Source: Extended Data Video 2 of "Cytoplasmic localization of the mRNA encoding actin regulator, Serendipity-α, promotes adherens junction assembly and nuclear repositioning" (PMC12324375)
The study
The authors examine Serendipity-α (Sry-α), an actin filament-binding protein, and its mRNA in Drosophila embryos during cellularization, when plasma membrane furrows grow in around about 6000 nuclei lying near the embryo surface.

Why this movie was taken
It shows an embryo injected with double-stranded RNA to reduce sry-α transcripts, for comparison with a buffer-injected control filmed separately. Nuclei carry Histone-GFP, shown in magenta. The drawn orange line marks the vitelline membrane, a shell around the embryo, used as the surface reference; apical is up and basal is down. The white arrow follows one nucleus; asterisks are authors' marks. One panel: a single-plane confocal cross-section at the embryo equator, ventral side, one image per minute. The printed clock runs from 1 min (start of cellularization) to 56 min. Scale bar 10 µm.

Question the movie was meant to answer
When sry-α is knocked down, how do the position, shape and orientation of nuclei relative to the embryo surface behave during cellularization?

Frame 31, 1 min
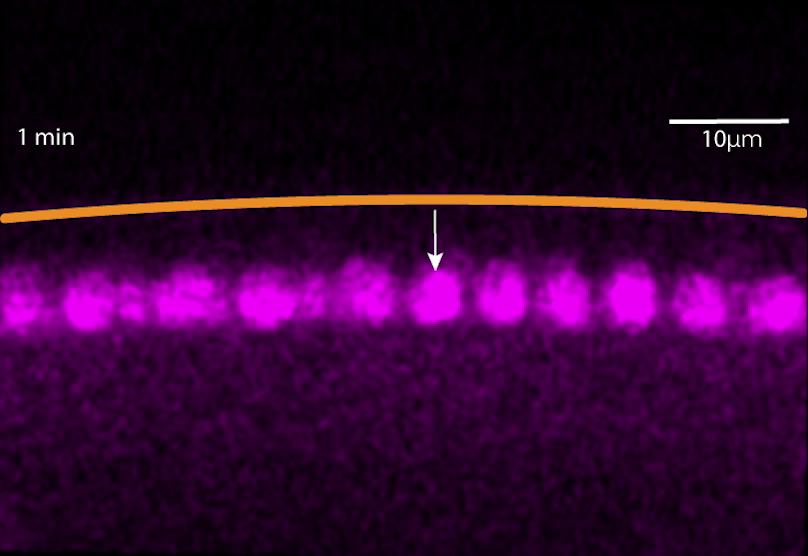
The embryo is a syncytium about to become an epithelium: after thirteen rounds of nuclear division without cytokinesis, about 6000 nuclei share one cytoplasm just beneath the surface. In cellularization, plasma membrane furrows grow inward between neighbouring nuclei, with actin and myosin at their tips, and enclose each nucleus in its own cell. In normal embryos, nuclei swell and elongate along the apical-basal axis during interphase 14, guided by microtubules that run basally from the apical centrosomes. They keep a single row, and in the companion control movies that row moves deeper late in cellularization, so staying at one depth is not the normal end state. The movie's opening card names a sry-α morpholino rather than the double-stranded RNA given in the background. A morpholino probably blocks translation and need not lower the mRNA. Sry-α is made zygotically and supports F-actin at the furrow tips (PMC3820746), so this experiment probably tests whether furrow actin also positions nuclei. Only chromatin is labelled; furrows, actin and the success of the knockdown must be inferred.

At 1 min the nuclei sit in a single layer, their apical edges roughly 5–6 µm below the vitelline membrane. They are compact and round to slightly oval, about 4–5 µm across, as expected soon after mitosis 13. Spacing is mostly regular; the smaller, dimmer profiles are probably nuclei cut off-centre by the single plane. The arrowed nucleus lies level with its neighbours, so this row is the baseline.

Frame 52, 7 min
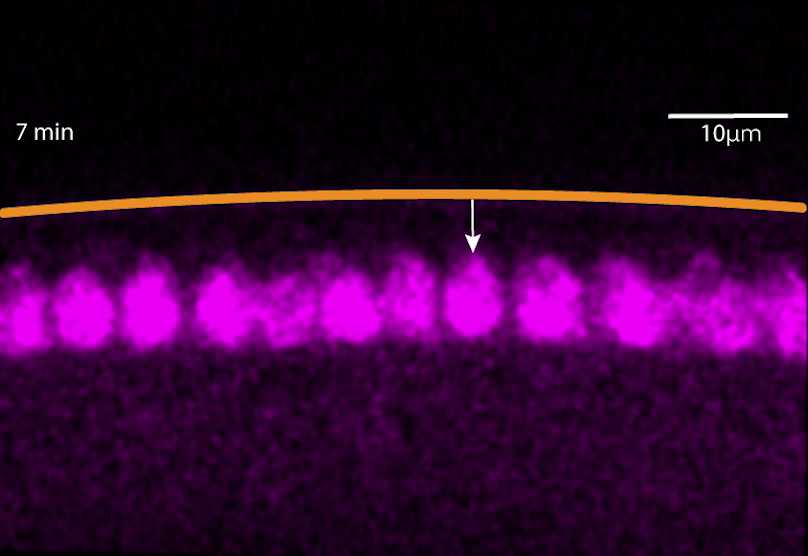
The nuclei are swelling and starting to elongate along the apical-basal axis, as expected early in interphase 14, when chromatin decondenses and import enlarges the nucleus. The arrowed nucleus goes from about 4.5–5 µm to about 7 µm tall but widens much less, so growth is already biased along one axis. Its apical edge rises slightly, to about 5 µm below the vitelline membrane, while its basal edge descends by 1–2 µm. This is extension at both ends rather than displacement of the whole nucleus. Microtubules from the apical centrosomes probably shape this growth, so that system seems to be working despite the morpholino; nuclei in the control-morpholino embryo reach a similar height by this time.

The row stays level and upright, with no nucleus dropping out. In other studies, sry-α is mainly transcribed zygotically around this stage and furrows are still shallow, so losing its protein may not matter yet. Neighbouring profiles change between frames, probably because the nuclear layer shifts relative to the optical section, so sideways movement is not evidence of a defect.

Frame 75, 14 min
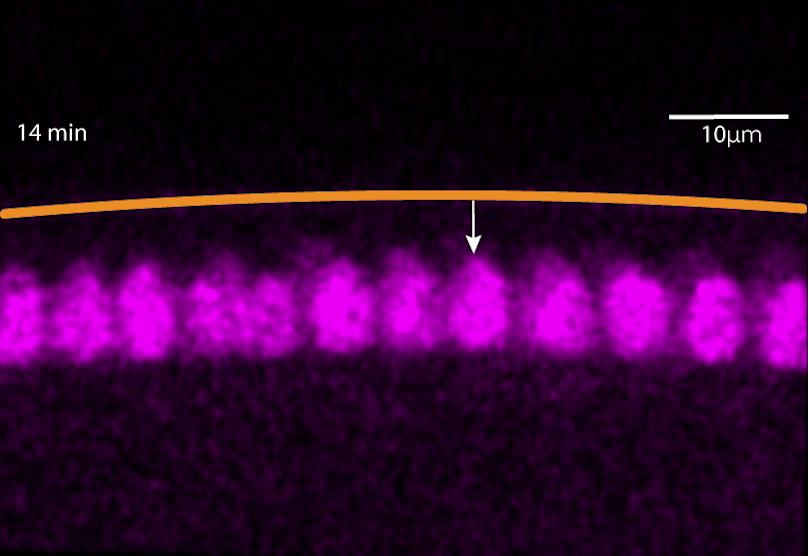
The nuclei keep elongating, but more slowly. The arrowed nucleus gains less than 1 µm in height over seven minutes, reaching roughly 7.5–8 µm, and hardly widens. Its apical edge holds about 5 µm below the vitelline membrane while its basal edge creeps inward, so growth is now mainly basal. The nucleus is therefore lengthening from a steady apical position rather than sinking. That suggests whatever anchors its apical side, probably its link to the centrosomes and cortex, still holds with sry-α targeted.

Histone-GFP looks more mottled in several nuclei, consistent with chromatin continuing to open in a larger nucleus, although focus could contribute. A faint neighbour on one side of the arrowed nucleus resolves into a clear upright oval, most likely because it entered the optical section.

The row remains single, upright and nearly level. In normal embryos furrows are still in their slow, shallow phase at this time, so this order does not show that Sry-α is dispensable; nor can it show how far the morpholino has reduced the protein.

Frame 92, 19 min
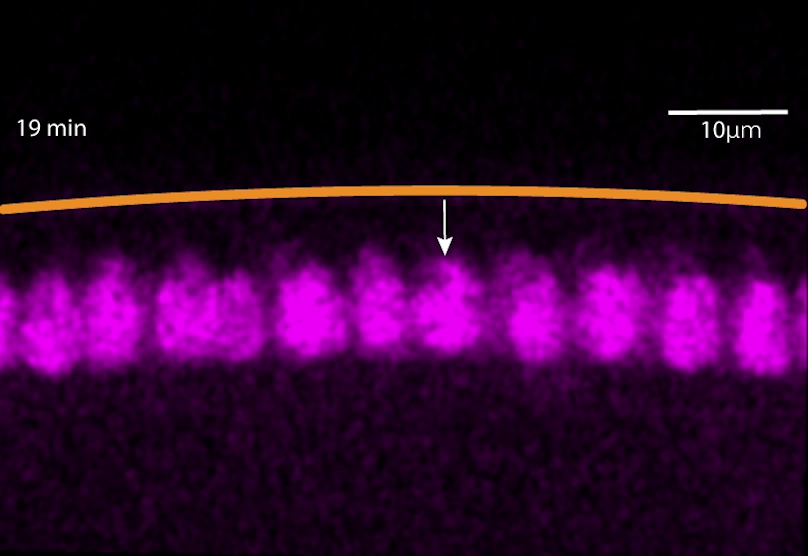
The nuclei lengthen only a little, but the whole row settles slightly deeper. Along the row apical edges end about half a micrometre lower and basal edges about 0.7–1 µm lower, so this small change is more a shared basal shift than growth. The arrowed nucleus stays about 7.5–8 µm tall, with its apical edge now roughly 6 µm below the vitelline membrane; it dips slightly near 18 min and barely recovers by 19 min. Part of the shift is within the uncertainty of where the vitelline line is drawn. In the control embryos nuclei also deepen slowly at this time, so it is no sign of failure. Nuclear volume growth may be slowing, or nuclei may be shifting through the focal plane; one section cannot separate these.

The whole row slides sideways by about 2–3 µm, mostly after 16 min, and neighbours keep nearly the same spacing. A shared shift like this suggests cortical or cytoplasmic flow, or embryo movement, rather than individual nuclei losing their anchorage.

The arrowed nucleus looks somewhat narrower apically than basally, and apical outlines vary along the row. Such changes come and go, so they are not yet clear deformation. The layer remains single and upright. Whether furrows are already weakened cannot be told from chromatin alone.

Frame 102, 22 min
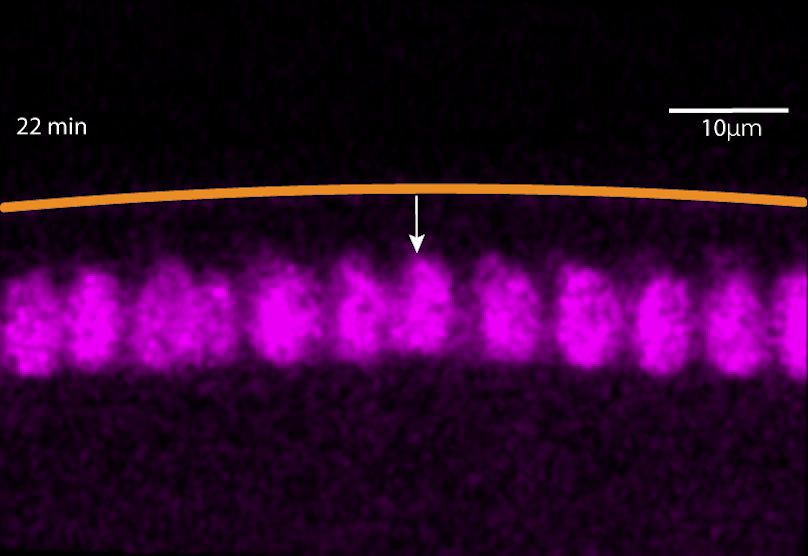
The nuclei stay upright and in one row, lengthening slowly at their bases. The arrowed nucleus hardly changes: it is about 8 µm tall, its apical edge roughly 5–6 µm below the vitelline membrane. Most of its neighbours do a little more, their basal edges ending about half a micrometre deeper while apical edges move much less. Growth is therefore slow rather than stopped, and the arrowed nucleus lags slightly.

The row slides sideways together by about 2 µm, with spacing largely kept. The nuclei therefore probably travel with the cortex or shared cytoplasm, or the whole embryo moves. Mottling and apical outlines vary from minute to minute, consistent with nuclei shifting through the optical section, and show no lasting deformation.

In normal embryos the furrow tips have passed about a third of the nuclear length by 20 min and only speed up near 30 min (PMC4958320). If that holds here, furrows already run alongside the apical part of each nucleus, yet position is still kept. Nuclei may for now depend mainly on their apical centrosomes and microtubules, or residual furrow actin may be enough.

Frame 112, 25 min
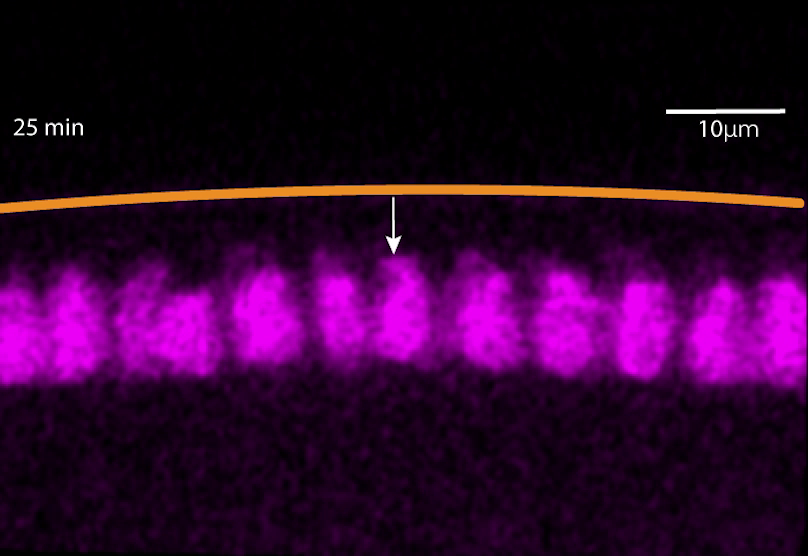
The nuclear row stays upright while slow basal growth continues. The arrowed nucleus goes from about 8 to roughly 8.5 µm tall. Its apical edge dips by about half a micrometre at 24 min but is back near 5.5–6 µm below the vitelline membrane by 25 min, while its basal edge ends about half a micrometre deeper. The gain is barely above minute-to-minute variation in one nucleus, but several neighbours reach similarly deeper basally, so it is probably real. The arrowed nucleus also looks narrower, with a tapered apical end, which could reflect elongation or an off-centre section.

One nucleus in the closely apposed pair beyond the arrowed nucleus's nearest neighbours sits a little lower than its partner. That unevenness is too small to call a loss of anchorage, but worth following.

The row again drifts sideways together by about 1.5–2 µm over the interval, so shared movement remains likelier than individual nuclei detaching. Any weakness in furrow actin has not yet clearly disturbed nuclear position.

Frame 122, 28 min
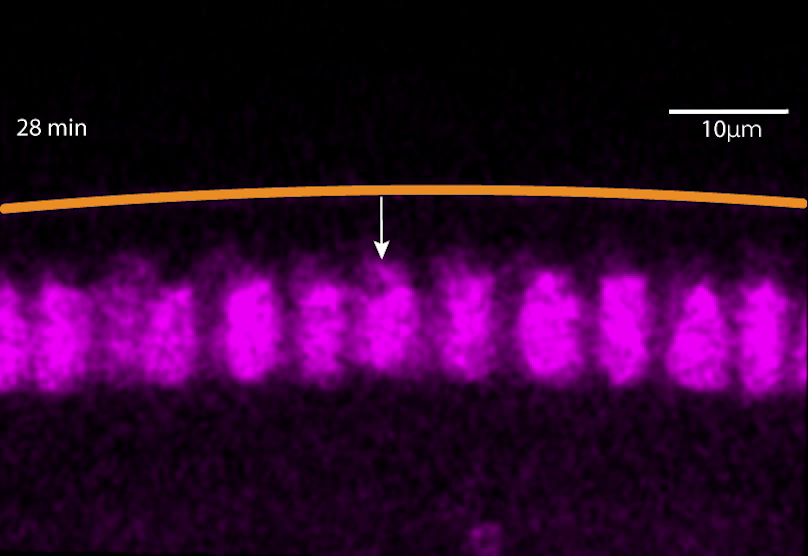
The nuclei extend a little further basally, confirming that slow growth continues along the row. Basal edges along most of the row end about 1 µm deeper. Apical edges respond unevenly: some hold and others dip by up to 1 µm, so slight descent of some nuclei is mixed with elongation. The arrowed nucleus's basal edge is nearly 1 µm deeper, but by 28 min its dense chromatin starts lower, with only a faint apical tip still about 6 µm below the vitelline membrane. That could be apical narrowing, early lowering, or an off-centre section.

One nucleus farther along is clearly wedge-shaped, narrow apically, while its neighbours stay upright columns. The higher member of the uneven pair fades, probably by leaving the section, so that lead cannot be followed.

A small, faint Histone-GFP-positive body appears deep in the interior from 27 min. It is probably a yolk nucleus or one lost from the cortex earlier; no nucleus visibly drops from the row to produce it.

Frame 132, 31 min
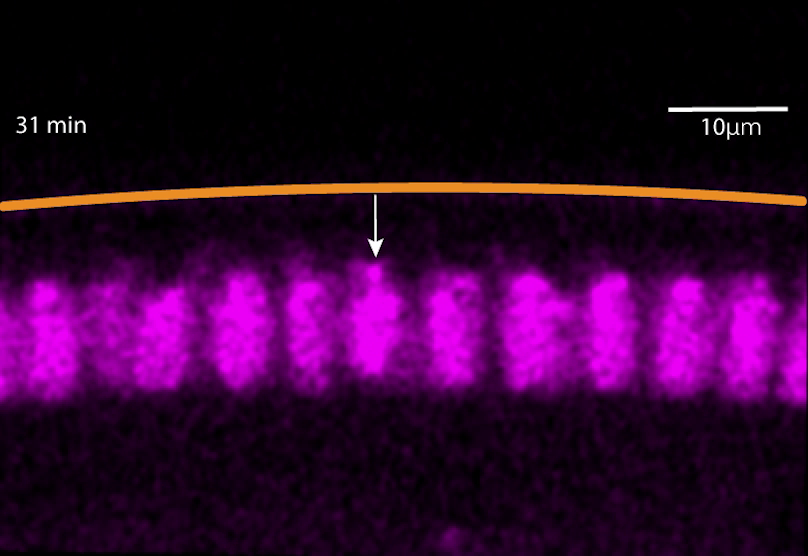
The nuclei stay in one upright row and lengthen at their basal ends, by about 0.5–1 µm in most over three minutes, which is faster than in the preceding intervals. With no clear shared descent of apical edges, this is elongation rather than displacement, and apical position still holds.

The arrowed nucleus now shows what was ambiguous at 28 min. Histone-GFP fills its apical tip from 29 min, and by 31 min the tip is a narrow knob above a wider body, still about 6 µm below the vitelline membrane. That weakens the early-lowering reading and favours apical narrowing, perhaps from uneven forces at the cortex or microtubules, or a dense apical patch of chromatin; an oblique section could look similar. Its basal edge stays about 0.5–1 µm shallower than its neighbours'.

The wedge-shaped nucleus becomes more columnar, so its shape was transient or sectional. Another, two along from the arrowed nucleus, keeps a sloping shoulder from 29 min, either deformation or an overlapping neighbour.

The deep body drifts about 3 µm sideways, farther than the row's roughly 1 µm, so it probably moves with interior cytoplasm.

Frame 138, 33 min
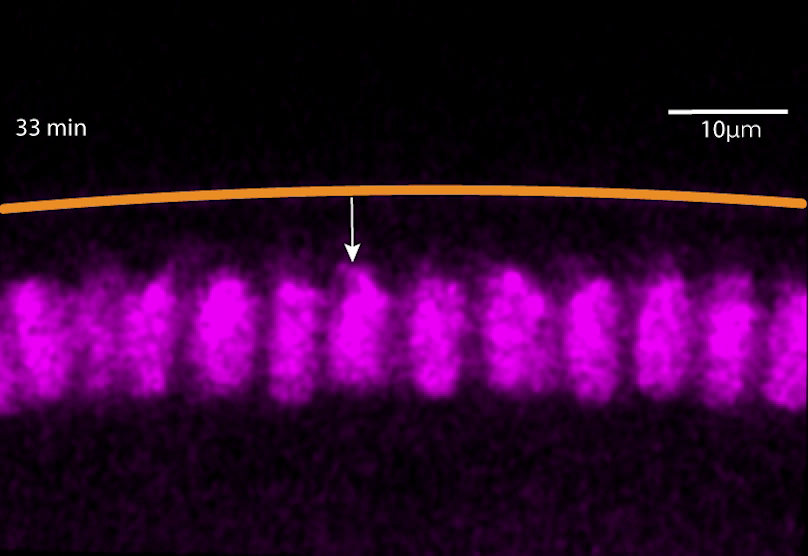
The nuclei keep their single upright row with almost no net elongation. Most basal edges hold; a few, including the arrowed nucleus's neighbours on both sides, reach about 0.5–1 µm deeper, and apical edges mostly hold. Apical position has not visibly failed. In normal embryos furrows speed up around this phase, but here their depth cannot be seen.

The arrowed nucleus broadens, while its basal edge deepens by only about a quarter of a micrometre; its apical tip stays about 6 µm below the vitelline membrane. The narrow knob merges at 32 min into a blunter, sloping apex. Since it lasted so briefly, it was probably a passing deformation or an oblique section, weakening the case for sustained apical narrowing. The nucleus two along keeps its shoulder, now gentler, so real deformation and overlap both remain possible.

The row slides together by about 1.5 µm, spacing largely intact, consistent with shared cortical movement. The deep chromatin body is gone by 32 min, probably carried out of the section.

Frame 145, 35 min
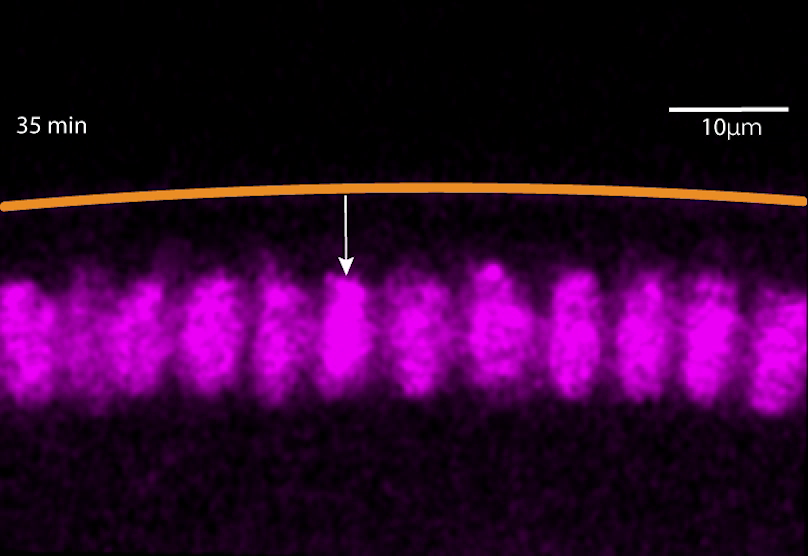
The nuclei hold their single upright row, and elongation pauses again, with neighbours' apical and basal edges mostly staying within about half a micrometre. The arrowed nucleus is the exception. Its apical edge descends from about 6 to 7 µm below the vitelline membrane, mostly by 34 min, and its basal edge also deepens by roughly half a micrometre. Because height hardly changes, this looks like a small downward shift rather than growth. It could be early loosening of apical anchorage, but it brings a protruding apex level with its neighbours, and moving deeper is what control nuclei do at later stages, so descent alone is no sign of failure. The nucleus also narrows, so loss of the apical tip from the section remains possible.

The nucleus two along now has a rounded apical knob above its sloping shoulder, formed from an apical chromatin spot already present at 33 min. A similar knob on the arrowed nucleus was brief, so this may be passing local deformation, an overlapping neighbour, or dense apical chromatin, which is also seen in control nuclei. The row again slides together by about 1–1.5 µm, so shared movement continues.

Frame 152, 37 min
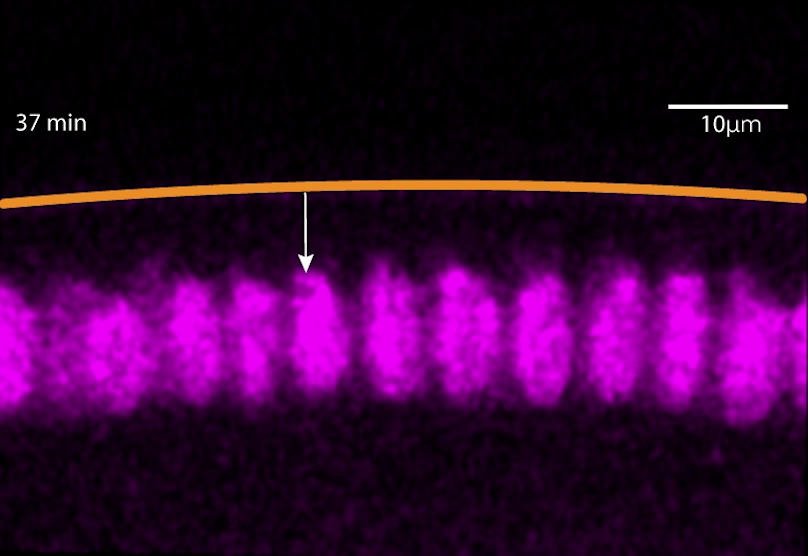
The nuclei extend basally again in one upright row. Along most of the row basal edges end about 0.5–1 µm deeper, while apical edges descend by less than half a micrometre on average, so growth is mixed with a slight basal shift. The arrowed nucleus and its immediate neighbours move least. A nucleus near the far end sits about 1 µm lower than the one next to it even allowing for the embryo's curvature. It could be slightly ahead of the row's basal shift, or cut differently by the section; the rest of the row does not follow.

The arrowed nucleus widens again, yet its apical edge remains about 7 µm below the vitelline membrane. A fuller profile with an equally low apex makes a lost apical tip less likely at 35 min and supports a small real descent, which has since stopped. The apical knob two along merges into a broader apex, so it too was short-lived, though a cleft still sets off its shoulder, leaving lobing or overlap possible.

The row slides together by about 2.5 µm, spacing largely kept, probably by continuing cortical or whole-embryo movement.

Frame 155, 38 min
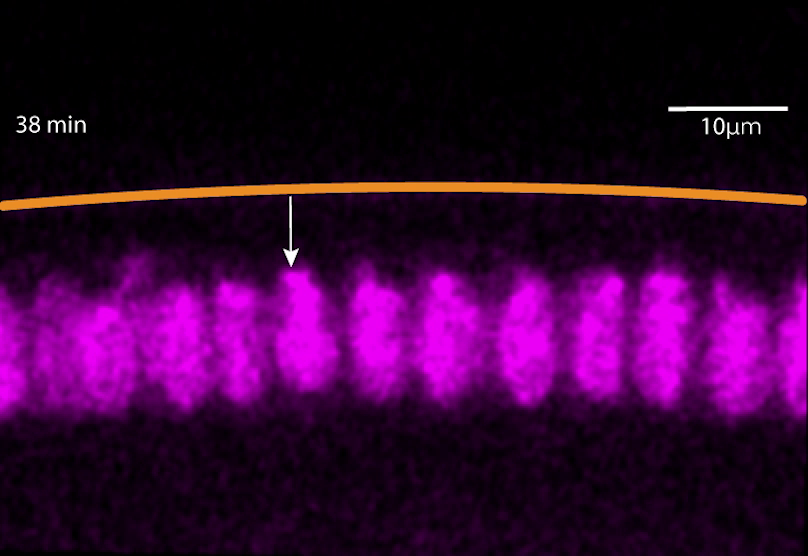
The nuclei stay anchored in one upright row with no clear net elongation over this minute, so nothing yet indicates a general failure of apical anchorage. The arrowed nucleus regains about half of its earlier drop: its apical edge is back to roughly 6.5 µm below the vitelline membrane, while its basal edge hardly moves. A narrow apical knob reappears above a wider body, much as at 31 min. The return of this shape suggests that its apex is repeatedly drawn out and relaxes, perhaps by uneven pulling from centrosomal microtubules or the cortex. Rocking in and out of the optical section would look similar. Either way, the 35 min descent was not a lasting loss of anchorage.

The low-lying nucleus near the far end also ends about half a micrometre shallower basally, weakening the idea that it is less well held. The row slides together by a further 1–2 µm with its order kept, consistent with continuing cortical or embryo movement.

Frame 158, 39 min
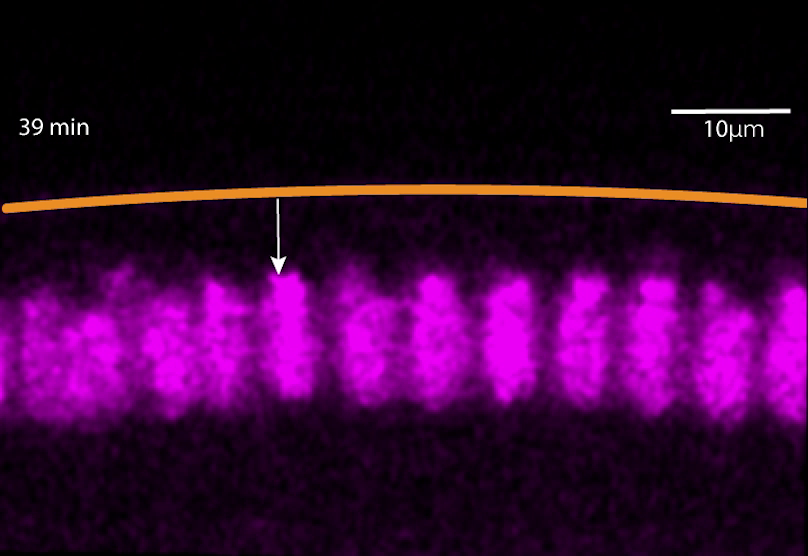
The nuclei stay anchored and upright, with no lasting elongation or descent over this minute. The arrowed nucleus straightens into a narrower column as its apical knob blends in again. Its apex stays 6.5–7 µm below the vitelline membrane and its base ends less than half a micrometre deeper, so the apical shape keeps fluctuating without the nucleus losing its place.

Its neighbour on the far-end side dims apically: dense chromatin now starts about 2 µm lower, under a faint apical wisp, while its base barely moves. That looks more like a tilt or an oblique section than sinking. Several nuclei toward the far end carry a dense apical cap or knob, set off by a constriction or cleft. In normal embryos centromeric heterochromatin clusters apically, so some of the knobs I read as deformation may be this chromocentre rather than pulled-out envelope; Histone-GFP cannot separate the two.

The row slides together by another 1–1.5 µm with its order kept.

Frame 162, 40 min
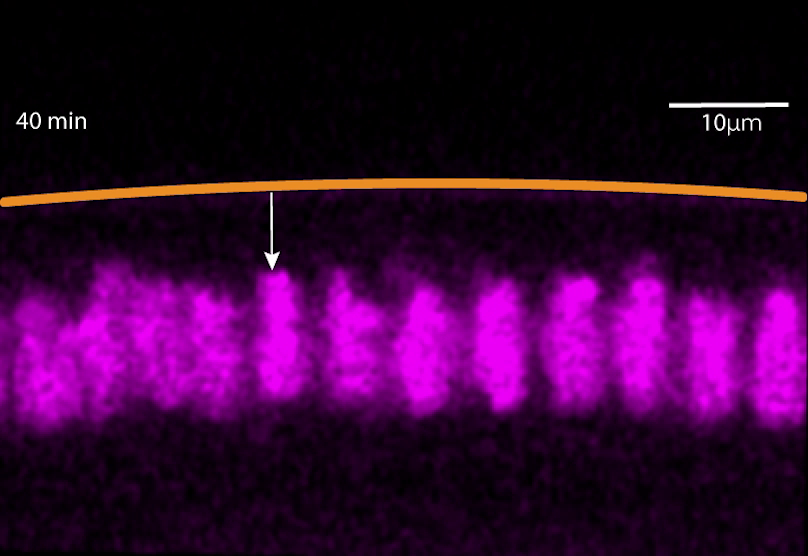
Most of the nuclei sit slightly deeper this minute, by roughly 0.5–1 µm at both ends, so the layer as a whole moves a little basally. About half a micrometre is within the placement uncertainty of the drawn vitelline line, so the differences between nuclei are more informative. The second and third nuclei beyond the arrowed one drop relative to it: the second by about 1.5 µm at both ends, a small descent, and the third by about 1 µm apically and slightly more basally, descent mixed with elongation. The arrowed nucleus narrows and ends about 7 µm below the line, having deepened less. In the buffer-injected and control-morpholino embryos the row has also begun to move deeper by this time, so this may be the start of the normal basal shift, with nuclei taking part unequally. One minute cannot establish that.

The nearest far-end neighbour regains dense chromatin in its faint apical wisp, supporting tilt or an oblique section over sinking at 39 min. On the arrowed nucleus's other side, profiles crowd and merge as a taller one strengthens, probably nuclei entering or overlapping in the section. Sideways drift slows to about 1 µm.

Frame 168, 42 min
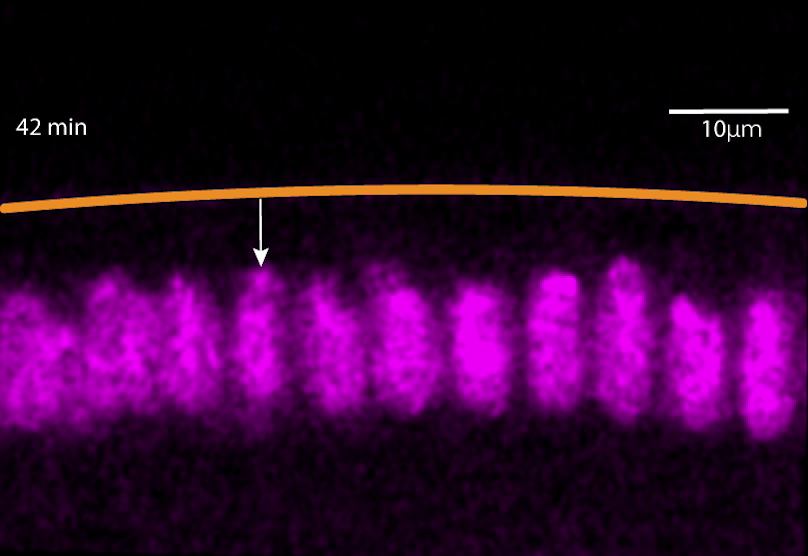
The nuclei stay in one row with little net elongation, and the basal shift hinted at 40 min does not continue. The second and third nuclei beyond the arrowed one end up to about 1 µm shallower basally, and the row as a whole sits no deeper than at 40 min. Over the same two minutes nuclei in the buffer-injected and control-morpholino embryos descend by about half a micrometre more, so this row may be starting to fall behind, although so small a difference between single embryos proves nothing. The arrowed nucleus's apex rises from about 7 to 6.5 µm below the vitelline membrane as it tapers and dims, while its base stays near its earlier depth.

Toward the far end, apical depth is more uneven. One nucleus's faint apical wisp fills with dense Histone-GFP to about 5.5 µm, while its neighbour develops a notched, then sloping apex roughly 3 µm lower. Local differences in microtubule or furrow-actin forces could cause this, but so could tilting through the section. The row slides together by about 1–2 µm before 41 min, then nearly stops.

